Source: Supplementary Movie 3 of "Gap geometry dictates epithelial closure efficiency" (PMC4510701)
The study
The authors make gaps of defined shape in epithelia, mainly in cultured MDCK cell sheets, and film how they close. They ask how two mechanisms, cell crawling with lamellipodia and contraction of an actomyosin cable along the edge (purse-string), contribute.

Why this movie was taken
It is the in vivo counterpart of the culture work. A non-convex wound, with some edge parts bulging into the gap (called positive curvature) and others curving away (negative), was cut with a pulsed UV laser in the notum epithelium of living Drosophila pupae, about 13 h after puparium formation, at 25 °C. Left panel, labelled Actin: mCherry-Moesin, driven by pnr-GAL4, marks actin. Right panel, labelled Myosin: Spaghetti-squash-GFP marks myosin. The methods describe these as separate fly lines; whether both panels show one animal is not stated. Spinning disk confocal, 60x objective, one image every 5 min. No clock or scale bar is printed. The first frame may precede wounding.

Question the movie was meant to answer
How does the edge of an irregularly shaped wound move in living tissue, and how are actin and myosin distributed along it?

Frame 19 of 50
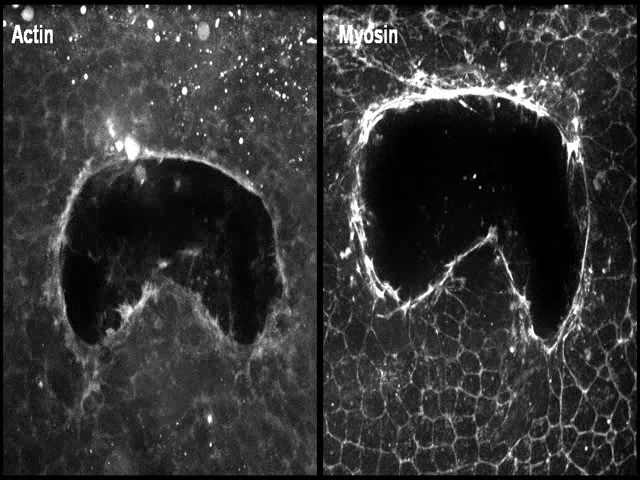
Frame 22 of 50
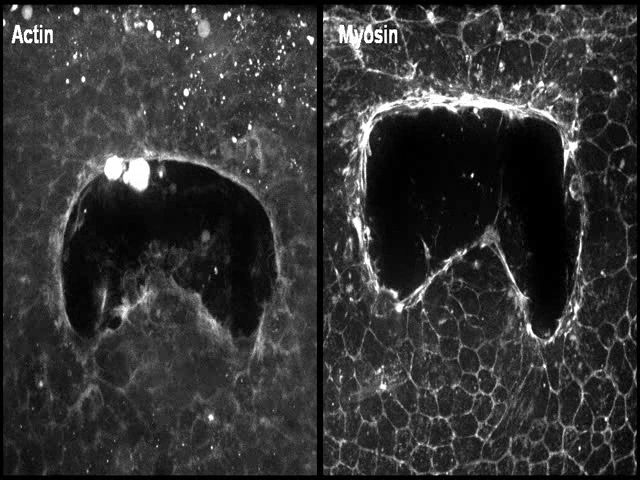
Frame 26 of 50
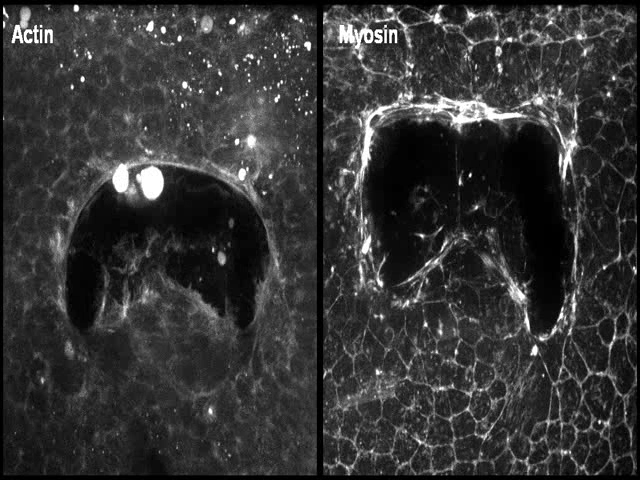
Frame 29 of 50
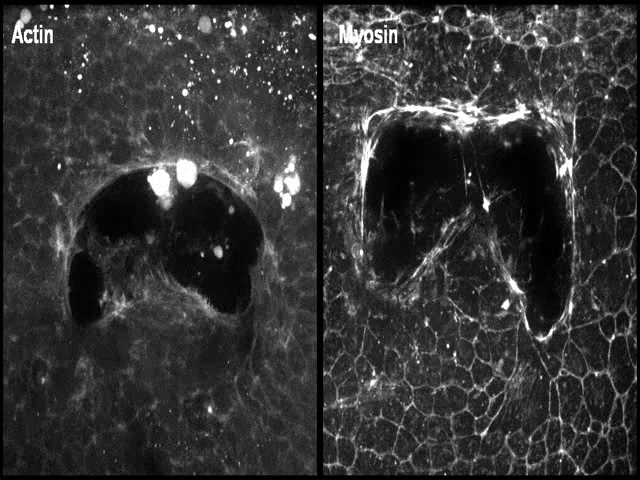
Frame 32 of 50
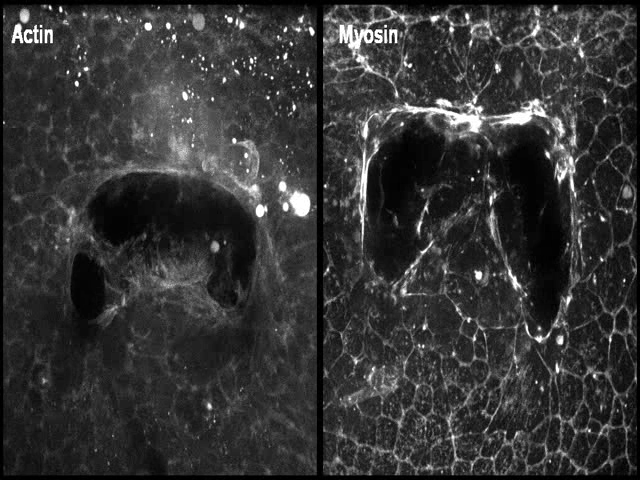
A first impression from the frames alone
A thin thread spans the gap between tip and far arc, and thread and apex both shift sideways before the tip advances. At frame 22 a faint straight line runs from the tip toward the far arc. By frames 26-27 a sharper, beaded line lies about one to two cell widths toward the broad bay. The tongue's apex is also displaced that way, while stationary debris beside it barely moves, so whole-field drift is unlikely. A dense Spaghetti-squash-GFP focus sits on the far arc where the later thread ends. From frame 29 the tip advances near this line, and the opposing fronts later meet in this region. The thread could be a long protrusion, a tether left from killed cells, or the margin of a very thin sheet. If it carries load or guides protrusions, it would couple opposite edges long before they visibly meet. The first and second threads may be different structures.

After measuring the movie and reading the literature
Thin myosin threads span a fly wound
In one horseshoe-shaped wound in a living fly pupa, at least two separate hair-thin myosin-bearing threads cross the open gap shortly before the tissue tongue advances, but what they are, and whether they pull on or guide anything, is untested.

What cannot be tested comes first: nothing here measures force, depth or cell identity, and there is one wound. The one available test of mechanical coupling went against it.

The first reader noticed a thin thread crossing the wound and read it as shifting sideways with the tongue's apex. The thread is real. A ridge search finds no continuous line in 12 of 12 frames from 10 to 21, a faint one in frame 22, and one in 10 of 10 frames from 23 to 32.

The sideways shift is not. In frame 25 two lines stand 46 pixels apart: a second thread joins and then replaces the first, and drifts slowly back. The apex also does not slide. Its bright myosin knob fades in place while a new cable arch brightens to the left, and by frame 29 the signal is central again and further forward. Debris moves less than 2 pixels over frames 22-25, so drift is excluded.

The far edge brightens where each thread ends, and is often sharply pointed there: the deepest point in the frame lies at the second thread in frames 26 and 28-31. But equally deep points occur in frames 12-15 at nearly the same places with no thread, and one outlasts the first thread. The edge may simply have preferred pointed sites from which threads arise, so I withdraw points as evidence of pulling.

I favour thin epithelial processes, or borders of a very thin sheet, that appear as the apex cable opens; short spikes at the tongue precede the first full thread, and faint signal rises between the lines, though compression limits this. Blood cells or fat body cells are a close rival: branched bodies lie in the same gap, and fat body cells seal pupal wounds with lamellipodia. Matrix or debris folds remain possible.

None of three cultured-cell movies shows a thread, but that is another system. The actin panel's strand ends on bright bodies and is not counted.

The source paper does not mention the threads in the passages read; its 90 and 180 minute images bracket them, and its enlarged 90 minute tip shows only short prongs. Supplementary Figure 4 is a bar chart. Filopodia that start contact between opposing fly epithelia are known. What is left is a longer, myosin-labelled span in one pupal wound, of unknown identity.

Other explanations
1. Hemocyte or fat-body-cell processes, or borders of such cells plugging the gap (about 35%). For: branched changing bodies in the gap and a branched node near the line in f27 and f29; fat body cells seal pupal wounds with lamellipodia, with hemocytes; the label should be in all cells (established knowledge). Against: straight lines that span the whole gap from the tongue region to the arc.
2. Passive tethers or folds of dead cells, basement membrane or cuticle (about 15%). Against: absent until about 100 min after frame 2, appear at two sites in sequence, drift while debris stays. A thin basement membrane at 14 h APF is reported, so not excluded.
3. Compression, drift or splice artefact (under 5%). Against: persistence, tilt, no block alignment, 12 clean earlier frames.
4. One thread dragged sideways with the apex: rejected by two threads in f25.
5. Thread guides or loads the tip: untested. The tip would reach this central region anyway, since it lies straight ahead (inference).

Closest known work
Nearest: PMC5339884 (opened, passages): Drosophila dorsal closure, filopodia initiate contact between opposing epithelial edges and promote zippering. Same: thin protrusions joining opposing fly epithelia. Different: embryo, zippering edges. Left as new: myosin-labelled lines spanning a wide pupal wound, in one wound, identity unknown.
PMC3994776 (opened, passages): embryonic wounds, cable plus filopodia that knit edges.
PMC6113741 (opened, passages): pupal wounds sealed by fat body cell lamellipodia with hemocytes; supports the main rival.
PMC13597085 (opened, passages): pupal notum wounds, early cable, later protrusions, syncytia at the front; no spanning thread in the passages.
PMC4309897 (opened, passages): closure over non-adherent regions, cites multicellular suspended bridges; in vitro.
PMC10958205 (opened, passages): thin notum basement membrane by 14 h APF.
PMC11519390 (opened, passages): pupal abdominal wounds; no thread in the passages.
Antunes et al. 2013 (pupal wounds) searched by title, not found, so not excluded as a precedent.

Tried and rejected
Cusps as evidence of pull: rejected as specific evidence, because equal cusps occur in f12-15 without threads; the first version of this report used only fixed control positions and overstated them. Fixed-box far-arc intensity is confounded by the arc moving into the box. Apex tracking by threshold was unstable, replaced by fixed boxes. Actin-panel ridge search: peaks 14.6, 23.1, 10.3, 6.4 in f27-30 over a noisy background (up to 8.3), under bright bodies; not counted. Watershed cell size unchecked, not used. The printed scale bar was not applied to the stretched movie; distances are in pixels.

